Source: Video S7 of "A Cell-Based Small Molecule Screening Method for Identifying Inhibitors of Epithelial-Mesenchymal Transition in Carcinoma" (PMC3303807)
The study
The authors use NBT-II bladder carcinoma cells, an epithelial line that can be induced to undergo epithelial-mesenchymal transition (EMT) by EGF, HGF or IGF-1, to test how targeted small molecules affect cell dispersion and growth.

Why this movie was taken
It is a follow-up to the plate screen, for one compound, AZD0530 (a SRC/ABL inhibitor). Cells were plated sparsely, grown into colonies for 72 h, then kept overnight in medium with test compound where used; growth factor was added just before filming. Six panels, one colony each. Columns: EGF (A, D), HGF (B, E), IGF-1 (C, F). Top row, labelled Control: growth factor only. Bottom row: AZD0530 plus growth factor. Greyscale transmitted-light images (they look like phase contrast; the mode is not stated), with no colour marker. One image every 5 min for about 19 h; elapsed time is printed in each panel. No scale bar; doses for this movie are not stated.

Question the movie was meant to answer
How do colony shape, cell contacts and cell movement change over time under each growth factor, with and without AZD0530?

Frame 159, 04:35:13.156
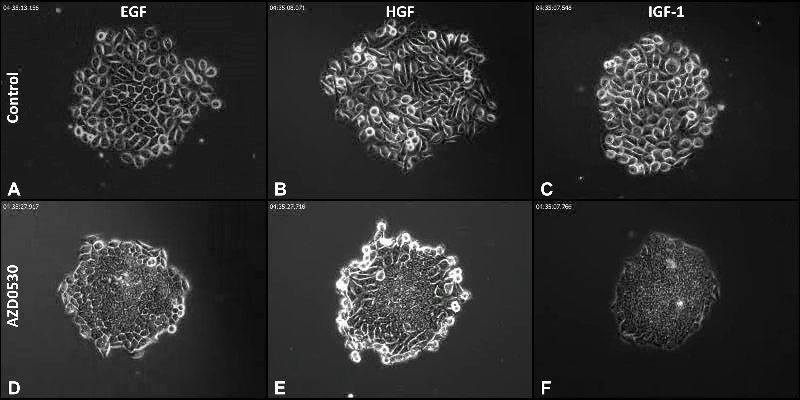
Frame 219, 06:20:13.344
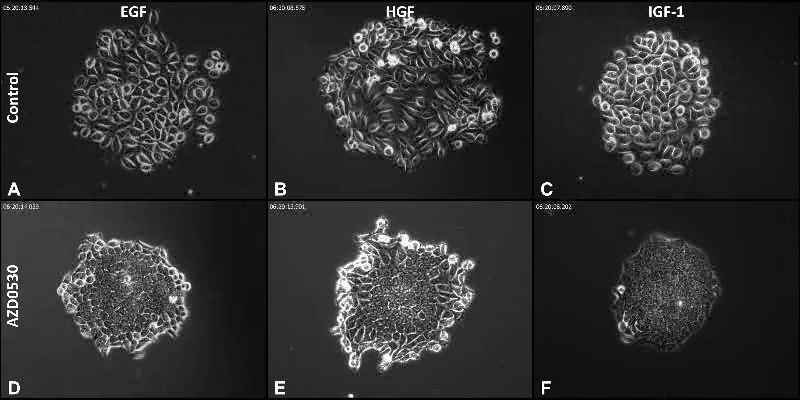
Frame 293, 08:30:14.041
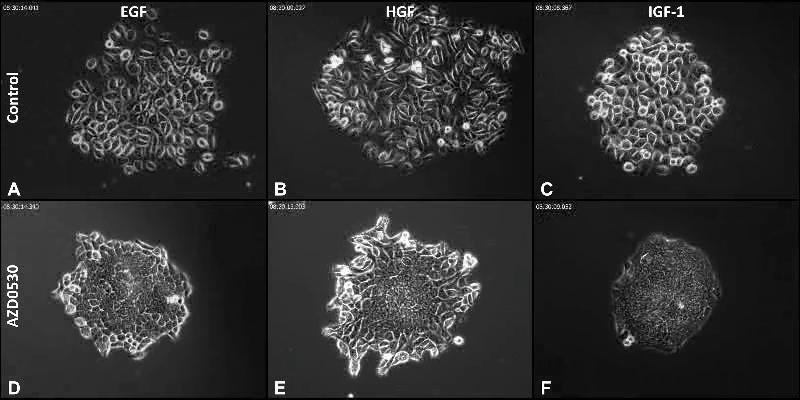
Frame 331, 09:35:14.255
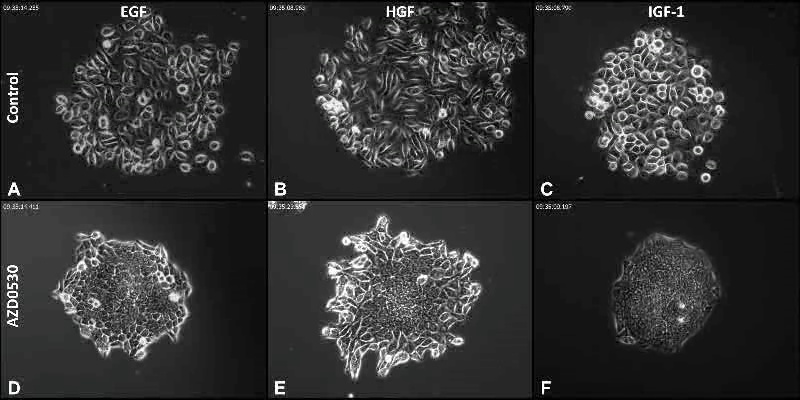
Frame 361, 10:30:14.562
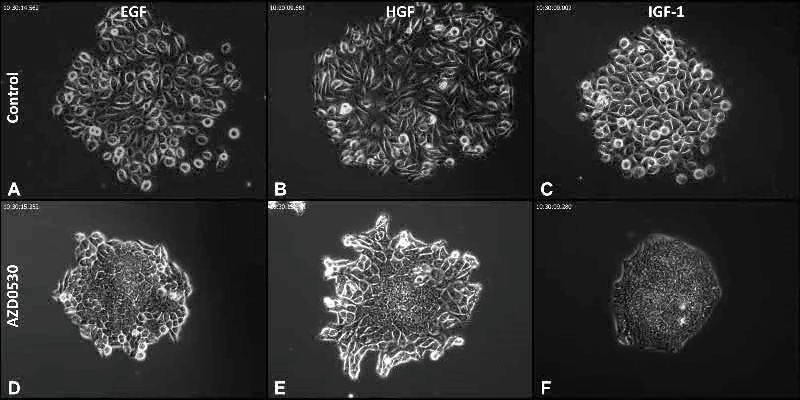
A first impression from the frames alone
HGF-treated cells repeatedly form and dissolve aligned bands, with thinning and refilling. Seen: slender cells line up in local bands, fan outward or converge, then shorten and reorient, while sparse zones open and refill over tens of minutes to hours. A roughly radial array surrounds a bright clump near frame 533. Inference: this resembles an active nematic, in which orientation defects gather or deplete cells; such accumulation is known in other cultured cells. Random crowding or substrate cues could also produce it.

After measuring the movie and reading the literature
HGF-loosened cells align only with close neighbours
In four of four bladder cancer colonies loosened by HGF, small gaps opened and refilled, typically within an hour, while any alignment between slender cells reached only one or two cells and swirl points in the pattern had at most a very weak link to where cells gathered or thinned.

Two tests the active-nematic reading needs could not be run: a flow field, since matching at five-minute spacing was unreliable, and true cell density, since there is no nuclear marker. The tests that could be run do not support it as the cause of the gaps, though they leave a weak trace.

HGF turns a cobblestone NBT-II colony into a loose, shifting sheet of slender cells. Small groups of parallel cells are plain by eye. Their order is short: in four of four HGF-control colonies, correlation is gone from 33 pixels, about two cell lengths. At 15-21 pixels it exceeds unordered synthetic rods clearly in S7, by about two standard errors in S1 and S2, and not in S6. Defect counts are 0.69-0.80 of randomised fields at fine smoothing, against 0.99 for unordered and 0.36 for ordered rods; at coarser smoothing S7 is 0.91 and IGF-1 looks like HGF.

Orientation at a place halves in about 13 minutes, but the IGF-1 control is nearly as fast. Sparse spots open and refill in four of four HGF colonies, 526 cycles in all, at 0.11-0.13 per site-hour against 0.02-0.05 in two IGF-1 colonies. A fixed cutoff on image texture enlarges that contrast. The radial array at frame 533 is one brief event; 267 bright clumps are on average slightly tangential.

Do crowds and gaps follow defects? Over 15 minutes, occupancy at +1/2 defects falls relative to -1/2 defects in four of four colonies, beyond two standard errors in two. The effect is 0.02-0.13 of ordinary variation, and by 30 minutes only two of four keep the sign. It is too small to account for the gaps. The pipeline recovers a planted loss in ordered rods; its power in weakly ordered images is unknown.

Alignment is not specific to HGF: some EGF and IGF-1 panels match or exceed it, while HGF with gefitinib, which still scatters, is low. Side-by-side packing on contact and loosened adhesion is the simplest account, and an inference.

The source paper uses the videos to confirm inhibited migration; the passages and figures read show dispersion and end-points, not these patterns. The nearest opened paper reports HGF-driven elongation and coordination in another carcinoma. What remains new is a set of local numbers for ordinary scattering.

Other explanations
1. Active nematic whose defects gather or deplete cells and so make the gaps (about 10%). For: 15-min occupancy change at +1/2 minus -1/2 defects is negative in 4 of 4 HGF colonies: -0.0086+-0.0030 (S7), -0.0026+-0.0047 (S1), -0.0017+-0.0028 (S2), -0.0103+-0.0023 (S6), exceeding 2 SE in 2 of 4; my inverse-variance pooling gives about -0.007+-0.0015. The backward-in-time test does not mirror it (0.0009, -0.0001, -0.0019, 0.0040). -1/2 defects gain slightly in 4 of 4. Against: size is 0.02-0.13 SD of ordinary change, too small to explain the gaps; at 30 min the sign is negative in only 2 of 4 at 8 px smoothing; IGF-1 -0.0012+-0.0012; no multi-cell order. A planted 30% loss near +1/2 in ordered rods is recovered (-0.039+-0.007; -0.007+-0.006 at -1/2), but power in weakly ordered, compressed images was not measured.
2. Random overlap only (about 7%). Against: defect ratios 0.69-0.80 vs 0.99. For: S6 alignment is within error of unordered rods.
3. Codec blocks (about 3%). Blocks exist; axis bias small.
4. Fixed substrate cues: not tested directly; orientation at a place falls to 0.05 by 2 h and 0.03 by 3 h in S7, so lasting cues are unlikely.
5. Clump organising an aster: 1 event lasting under about 15 min at peak; 267 clumps average tangential.

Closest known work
Nearest opened: PMC3435317 (passages): HGF/SF makes DA3 mammary carcinoma wound sheets faster, more spread, elongated and coordinated. Same: HGF, elongation, motility over time. Differs: wound sheets, no orientation-correlation or gap-turnover measure in the passages. Left as new: only numbers for short-range alignment and gap turnover in scattering NBT-II colonies.
PMC13469578 (opened, passages): model, citing MDCK experiments, of defect-linked holes that can heal; high friction suppresses them. Differs: confluent sheets.
PMC10372565 (opened, passages): fibroblasts on ridges; says some cell types accumulate at positive and deplete at negative defects, not universally. Differs: imposed defects.
Openings only: PMC11459176 (local nematic order in a model), PMC10505199 (MDCK order), PMC5379206 (HGF on MDCK islands), PMC2375255 (bladder-line scattering). PMC7614076 could not be read.

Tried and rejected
First tile correlation used too high a threshold and was noisy; replaced. The 27-33 px bin is empty by grid geometry. Patch matching beat its null for only 57-73% of patches in HGF panels, so velocity and divergence fields were not built: an untested part of the first reader's proposed check. Persistent aster rejected. Not run: nuclear density (no marker), power of the defect test in weakly ordered images, codec-matched synthetic rods.

